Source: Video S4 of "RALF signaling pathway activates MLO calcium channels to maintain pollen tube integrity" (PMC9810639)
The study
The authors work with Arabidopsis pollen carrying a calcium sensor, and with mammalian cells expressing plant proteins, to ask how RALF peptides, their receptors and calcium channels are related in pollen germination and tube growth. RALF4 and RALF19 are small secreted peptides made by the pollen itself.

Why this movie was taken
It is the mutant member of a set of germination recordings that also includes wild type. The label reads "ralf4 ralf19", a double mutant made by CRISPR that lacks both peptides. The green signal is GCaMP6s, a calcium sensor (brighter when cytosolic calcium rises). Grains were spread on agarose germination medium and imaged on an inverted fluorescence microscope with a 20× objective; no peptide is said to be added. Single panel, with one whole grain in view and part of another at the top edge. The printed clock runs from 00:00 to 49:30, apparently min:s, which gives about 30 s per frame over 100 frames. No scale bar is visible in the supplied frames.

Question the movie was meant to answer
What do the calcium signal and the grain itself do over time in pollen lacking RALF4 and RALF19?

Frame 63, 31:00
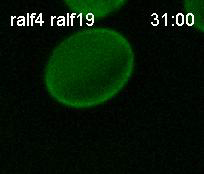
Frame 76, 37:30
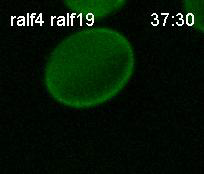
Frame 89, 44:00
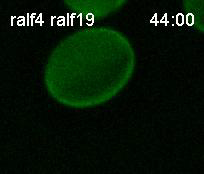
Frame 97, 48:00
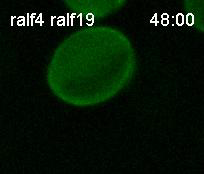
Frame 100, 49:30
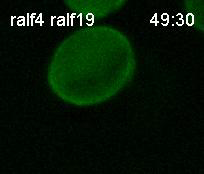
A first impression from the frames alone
The end that stretches is the end that later fails: a calcium-silent, polarised weak site. Seen: the late length gain lies mainly at the end beside the dim flank, and this same end softens and leaks at 47:30. GCaMP6s shows no hotspot there until at most a slight brightening one frame earlier. Established: the wild-type exit site is normally accompanied by a local calcium rise. Inference: choice of a site and local wall loosening may go ahead without RALF4/19 and without a resolved calcium signal, leaving a site that yields but is not reinforced. A pre-existing aperture or a flaw in the wall could give the same coincidence, and a small slide of the grain complicates the choice of end.

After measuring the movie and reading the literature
Mutant pollen bulges near where it later leaks
In the one filmed pollen grain lacking RALF4 and RALF19, one end slowly pushes outward for about 40 minutes with no detectable calcium signal and then leaks at the edge of that bulge, while the one filmed normal grain also bulges first at the end where its tube comes out.

Normal Arabidopsis pollen picks one place on the grain, raises calcium there and pushes out a tube; grains lacking RALF4 and RALF19 burst. The first reader proposed that in the filmed mutant grain the end that stretches is the end that fails, without calcium. The decisive tests, many mutant grains and polarity or wall markers, cannot be run here: the claim rests on 1 of 1 grain.

The shape change is real. Between frames 66-76 and 90-94 the right end moves out about 1 px while the opposite end and the neighbour stay still, and a rigid fit to the rest of the outline leaves the displacement at that end. It is not late: the end advances about 0.04 px per frame from frame 16 to 94, some 40 minutes, and a coarse ellipse fit shows almost no net lengthening. At 47:00 a local step of about 1 px appears at -16 to +4 degrees, twice the largest event in frames 31-94. At 47:30 fluorescence appears outside the grain only at -32 to +16 degrees, and the far side recoils about 2.5 px. The leak lies at the edge of the stretched sector, 20-30 degrees from its maximum, and its lower half had hardly stretched.

Calcium silence holds within limits. The script that finds wild-type hotspots at up to 2.7 times the interior median finds about 1.2-1.3 in the mutant. The brightening one frame before failure is best read as wall movement. Interior signal steps up at the leak, from calcium entry or geometry.

The one wild-type grain also bulges at its future exit, from 1.5 px by frames 21-25 to 3.8 px by 51-54, before the tube at about frame 56, with strong calcium; there bulge and exit coincide. R240C, without a tube, shows no bulge but is a weak control. So the mutant resembles a grain that begins germination and breaks. A thin wall region yielding to turgor would look the same, and chance overlap of stretch and leak is roughly one in three.

The source paper reports collapse without calcium elevation but, in what was examined, not grain shape or site. The nearest opened paper describes a turgor-driven bulge and suggests that early bursts follow failure to set a growth site; others place polarity factors and wall material at the future site. What is new is one measured, one-ended bulge before a calcium-silent leak. Whether that site is chosen or merely weak is untested.

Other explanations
1. Passive turgor swelling at a pre-existing thin or aperture region (0.32). For: constant speed of about 0.04 px/frame from early on, no onset, leak adjoining the dim flank that is present from frame 1. Against: only the likeness to wild type, whose bulge could also be passive. These movies cannot separate this from the best reading.

2. Roll, tilt or slide (0.08). For: centroid moves about 2 px over the movie, orientation 1-2 deg, and the fitted major axis hardly grows; the neighbour drifts 0.6-1.1 px early. Against: late rigid shift about 0, neighbour still, residual at one end only. A slight out-of-plane roll is not excluded.

3. Threshold, bleaching or focus artefact (0.03). Interior falls about a third, but two edge methods agree and the opposite end stays still.

4. Remaining 0.02: others. A hidden local calcium rise is compatible with any of these; none is seen above about 4% per-frame noise.

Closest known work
Nearest: PMC4404733 (opened in passages). Wild-type Arabidopsis pollen forms a roundish bulge thought to be turgor-driven, and early bursts in aro1-3 and seth4 are suggested to follow failure to set a local growth site. Same: bulge, then burst. Differs: bulge of the emerging tube, no ralf4 ralf19, no calcium.

PMC9810639 (source, opened): same movie; collapse without calcium rise, not the bulge or its position.

PMC12043234 (opened): GEF8/9/11 gather at the future germination site minutes before emergence; long Ca2+ elevations in all 13 wild-type cases, altered but not lost in gef8; site not fixed by apertures. No RALF mutant or outline measurement in the parts read.

PMC5225640 (opened): SEC3A marks the future site; callose, pectin and cellulose are laid down in the incipient bulge. It cites BURSTING POLLEN (Hoedemaekers 2015), not opened.

PMC11591785 (abstract only): RALF4 added to tubes.

Left as new: in one ralf4 ralf19 grain, a measured one-ended expansion before a calcium-silent leak beside it.

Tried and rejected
- 'Late' stretch: rejected; speed constant from frame 16 to 94.
- Stretch maximum and leak at the same point: rejected; they overlap but are 20-30 deg apart.
- Frame-95 local calcium rise: not supported; just-inside signal does not rise.
- In-plane drift or rotation as full explanation: rejected for frames 66-94; it contaminates early frames.
- First WT and R240C edge tracks locked onto the bright interior; redone with a fixed threshold. R240C remains a weak control.
- Ellipse major axis: almost no net growth; insensitive and biased by fading, but it does not support the first reader's 'length gain'.
- Expulsion of most contents: not seen; area falls about 2%, interior stays bright.
- Interior step at frame 96: calcium entry or geometry/focus; left open.

